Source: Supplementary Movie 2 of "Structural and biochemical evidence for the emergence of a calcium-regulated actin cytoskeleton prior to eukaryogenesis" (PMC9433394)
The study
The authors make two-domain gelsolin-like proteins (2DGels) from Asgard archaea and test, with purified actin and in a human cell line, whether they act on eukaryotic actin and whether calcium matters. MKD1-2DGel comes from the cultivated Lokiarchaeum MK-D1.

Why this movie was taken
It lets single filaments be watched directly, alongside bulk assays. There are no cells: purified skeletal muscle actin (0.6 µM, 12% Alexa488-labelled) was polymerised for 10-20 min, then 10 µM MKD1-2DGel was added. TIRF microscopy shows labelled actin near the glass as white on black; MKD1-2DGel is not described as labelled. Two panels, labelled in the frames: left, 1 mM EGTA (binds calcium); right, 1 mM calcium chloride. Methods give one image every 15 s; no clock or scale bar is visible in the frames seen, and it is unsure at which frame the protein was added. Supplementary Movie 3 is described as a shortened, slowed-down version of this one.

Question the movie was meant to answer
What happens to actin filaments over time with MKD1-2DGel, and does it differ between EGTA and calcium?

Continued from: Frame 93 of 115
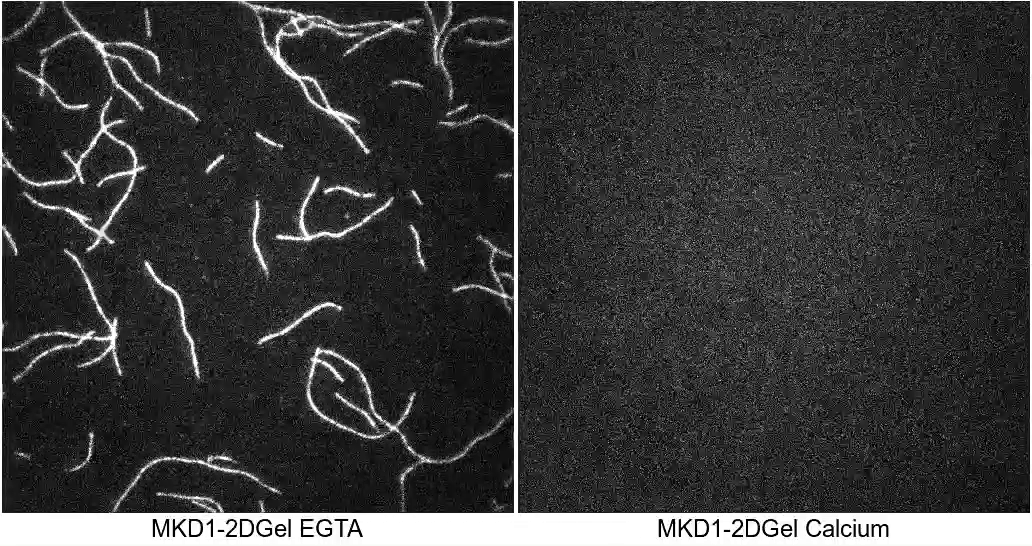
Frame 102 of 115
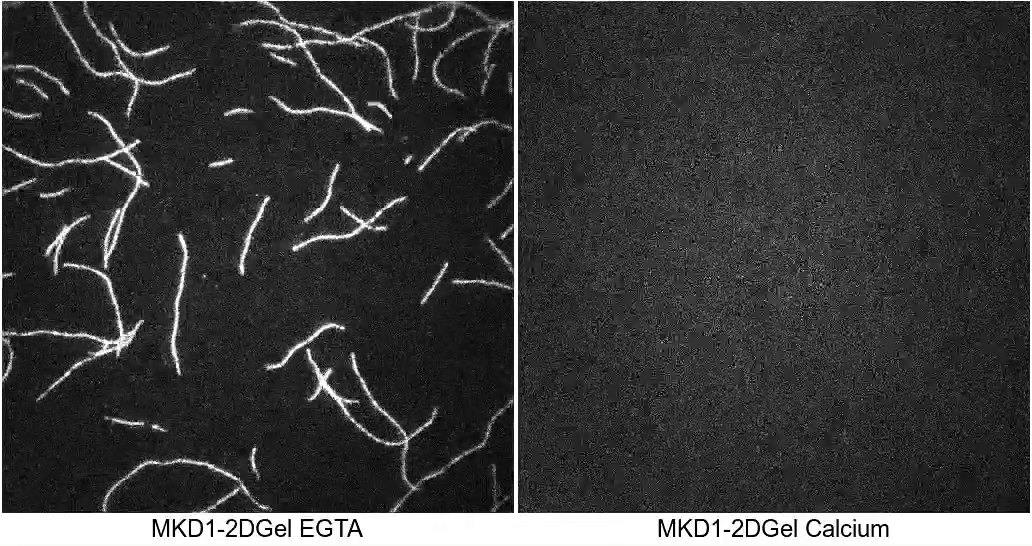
In EGTA, thermal motion keeps reshuffling largely intact actin filaments. About 30 s in, the shortened filament left of centre touches the left-hand group end to end and seems to regain at least its lost length, then separates at its reduced length within 15 s. End-to-end contact can therefore look like one continuous filament and parting like a cut. Whether the partner was the lost piece is unclear, but they did not anneal stably. The filament's long, smooth growth beforehand still makes the proposed break likely.

The shortened filament meanwhile keeps growing, by about 8% over these 90 s and at its former pace, so the remaining part still carries an open growing end. The central filaments form a square, then a bowl, and part with their lengths kept. The loop right of centre opens at its top and a neighbour slides off, again favouring weak, reversible attraction. At the lower left, a short filament now shows a gap near one end, which could be a fresh break, a segment lifted off the glass, or a second piece.

In calcium, no filaments return 16 minutes after they vanished.

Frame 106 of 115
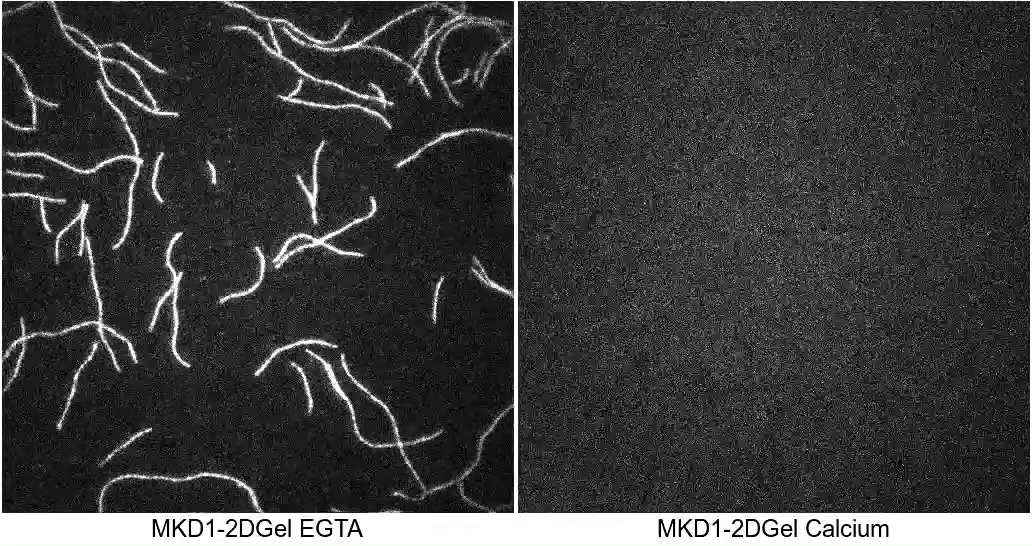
In EGTA, thermal motion keeps bringing actin filaments together and apart, with no clear cutting over these 45 s. The short lower-left filament is continuous again within one imaging step and keeps its overall length, so the gap I noted was probably a segment briefly lifted off the glass rather than a fresh MKD1-2DGel cut, although two aligned pieces touching cannot be excluded.

A short filament leaves the left-hand group, briefly bridges to the isolated filament left of centre, then lies across it like a branch. No branching protein was added and it arrived from elsewhere, so this is contact. The isolated filament bends without breaking and gains about 4%, at the edge of tracing error but consistent with continued growth. Similarly, a central filament touches its neighbour, leaves and curls into a hook unbroken, while small filaments in the cluster right of centre separate. All this favours weak, reversible association.

In calcium, still no filaments return, nearly 17 minutes after they vanished.

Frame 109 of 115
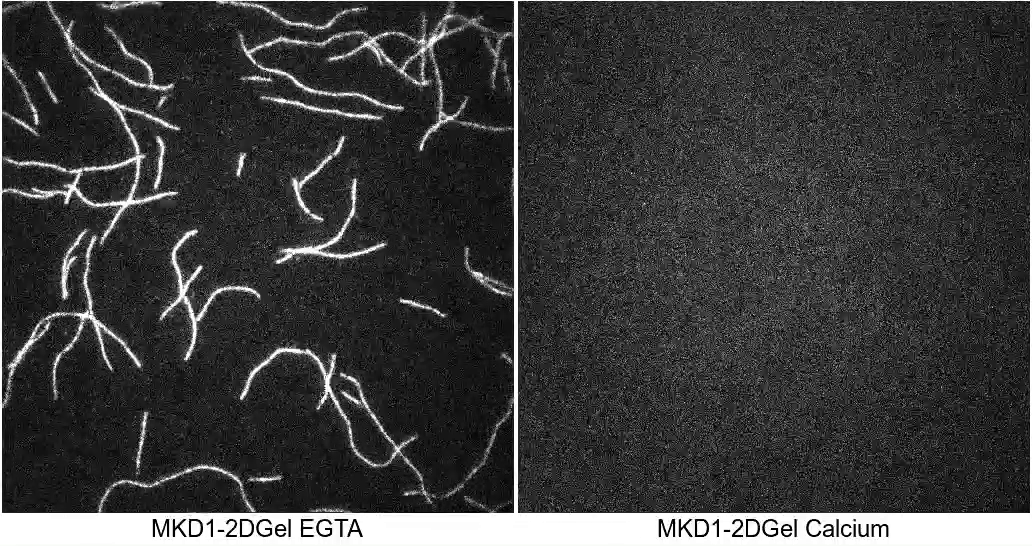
In EGTA, actin filaments keep diffusing, bending and swapping partners over about 30 s, with no clear growth or cutting. The central hooked filament again springs nearly straight, touches the tip of a neighbouring pair, then leaves and rests against the side of the isolated filament left of centre. Its length holds within tracing error, so the contact neither anneals nor breaks it. The short filament that had looked like a branch on that isolated filament now clearly extends on both sides of it, which confirms a crossing.

Above centre, two filaments in a narrow V separate, then meet again at their ends in a bent shape. The small rods turn freely at constant length, so they show no measurable subunit gain or loss. In the left-hand group, one filament now lies across the long vertical one; its apparent lengthening probably reflects sliding and overlap rather than growth.

In calcium, still no filaments return, more than 17 minutes after they vanished.

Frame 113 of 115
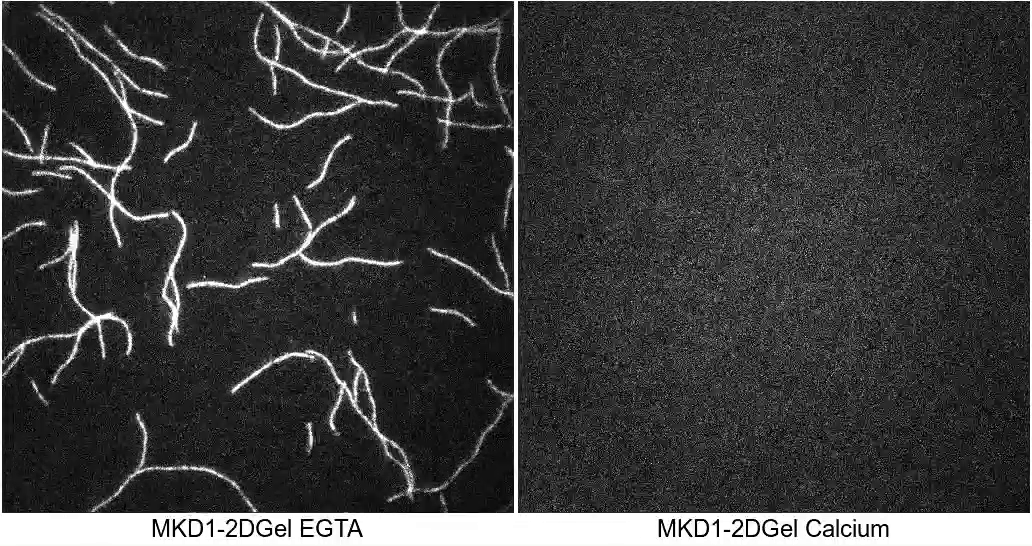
In EGTA, actin filaments keep associating and parting over these 45 s without clear growth or lasting cuts, so MKD1-2DGel still leaves the polymers largely whole. The arch below centre separates into a straight filament and a neighbouring strand, then the two meet end to end again; the straight piece keeps its length. The arch was therefore probably two touching filaments, though a break followed by renewed contact would look the same.

The short filament crossing the isolated one left of centre slides off, turns parallel and settles along its lower half. The formerly hooked filament leaves that filament's side at about its former length. In the left-hand group, filaments draw into a thick strand, then partly splay within about 15 s. Such reversible pairing fits crowding or at most weak cross-linking. A Y at the lower left forms as a rod meets a longer filament, so it is contact rather than branching.

In calcium, no filaments return, 18 minutes after they vanished.

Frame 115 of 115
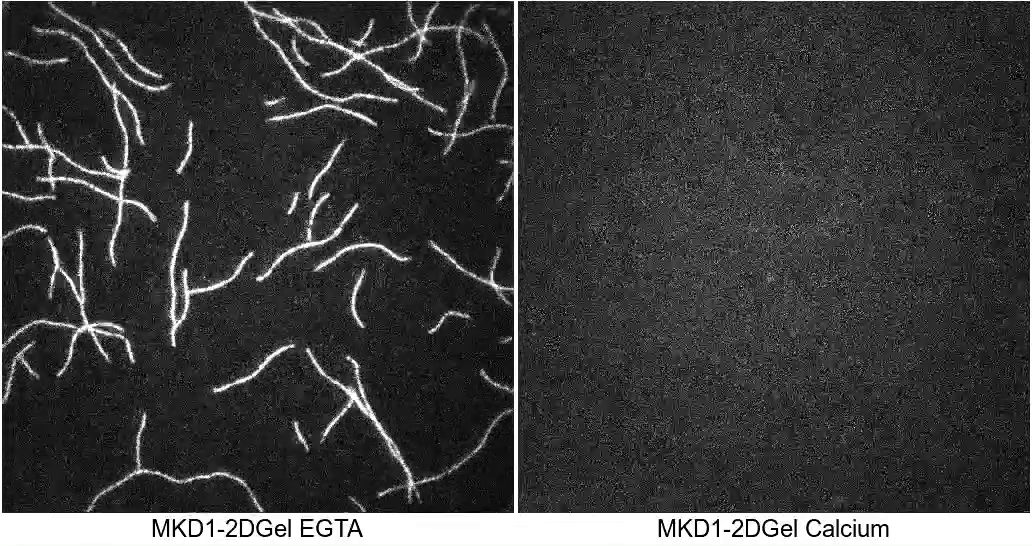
In EGTA, the actin filaments end the movie still long and mobile, because contacts keep coming apart over these last 15 s without visible cutting. The thick strand in the left-hand group splays into separate filaments, and the central branched-looking pair parts into two. The arch below centre opens again, its straight piece keeping its length, which further supports touching filaments. The isolated filament left of centre straightens while its short neighbour peels away at one end. A third filament now meets that neighbour's side, again as contact rather than branching. Any cross-linking by MKD1-2DGel without calcium is therefore weak at most. The visible polymer near the glass is now about two-thirds above its starting amount, from growth and probably from arrivals.

In calcium, no filaments return, more than 18 minutes after they vanished. Together with the early fragmentation along filaments, this supports calcium-dependent severing and lasting disassembly. Capping or monomer binding probably helps prevent regrowth, but the movie cannot distinguish them, and without actin-only controls it cannot exclude partial growth inhibition or rare severing in EGTA.

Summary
Skeletal muscle actin starts as long, flexible filaments in both buffers (0 min). In calcium, filaments break at many points along their length between about 0.5 and 1 min; the pieces then shorten and dwindle, and none is left by 1.75 min. MKD1-2DGel, unlabelled and probably present by then, most likely cuts them. None return by 20 min, so the actin probably remains as tiny capped fragments, protein-bound monomers, or both.

In EGTA, filaments persist throughout, and visible polymer ends about two-thirds above its start after an early dip. Growth is uneven: one isolated filament doubles in length between 2 and 15.5 min at a steady pace, and another gains about three-quarters by 11 min, while some rods and mid-length filaments do not change for 6-11 min. Free actin and some open ends therefore remain. Apparent branches and bundles usually separate. A few breaks are probable, two near 0.75-1 min and one near 15.75 min.

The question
MKD1-2DGel rapidly fragments and disassembles actin filaments in calcium but leaves most intact in EGTA. The movie answers the calcium comparison clearly, but the mechanism only partly. Frame 1 shows intact filaments in both buffers; the frames leading to 15 show breaks along filaments, then their disappearance, which supports severing rather than end depolymerisation alone. Frames 39, 79, 102 and 115 show persistent EGTA filaments and none in calcium. In the companion movie of the related Loki2DGel, calcium filaments persist and end up denser, so calcium or illumination alone is unlikely to cause the loss. Capping, monomer binding and the fate of the fragments remain unresolved. Without actin-only controls and a known addition time, attribution to MKD1-2DGel is very likely rather than proven, and weak EGTA effects cannot be excluded.

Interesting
1. Fragments vanish within about 45 s, shortening as they go. In other work, pointed ends lose subunits much more slowly than barbed ends, so barbed-capped fragments should shrink slowly. Continued cutting, perhaps with detachment from the glass, seems likelier; moderately sure. Tethered filaments, sedimentation and electron microscopy of the products could separate these.

2. Disassembly lasts about 18 min without visible regrowth. The absence is certain; its cause is not. Adding EGTA afterward would test reversibility, while protein titration, seeded barbed-end growth and monomer-binding assays would separate capping from sequestration.

3. In EGTA, growing filaments share nearly one rate while others in the same field stand still. Depleted or sequestered actin should slow all of them, so blocked barbed ends, perhaps by weak calcium-independent capping, seem likelier; I am confident of the unevenness, less of its cause. Labelled MKD1-2DGel at filament ends and an actin-only EGTA movie would test it. Filaments also pair side by side and part, through weak binding or crowding; co-sedimentation in EGTA would separate these.

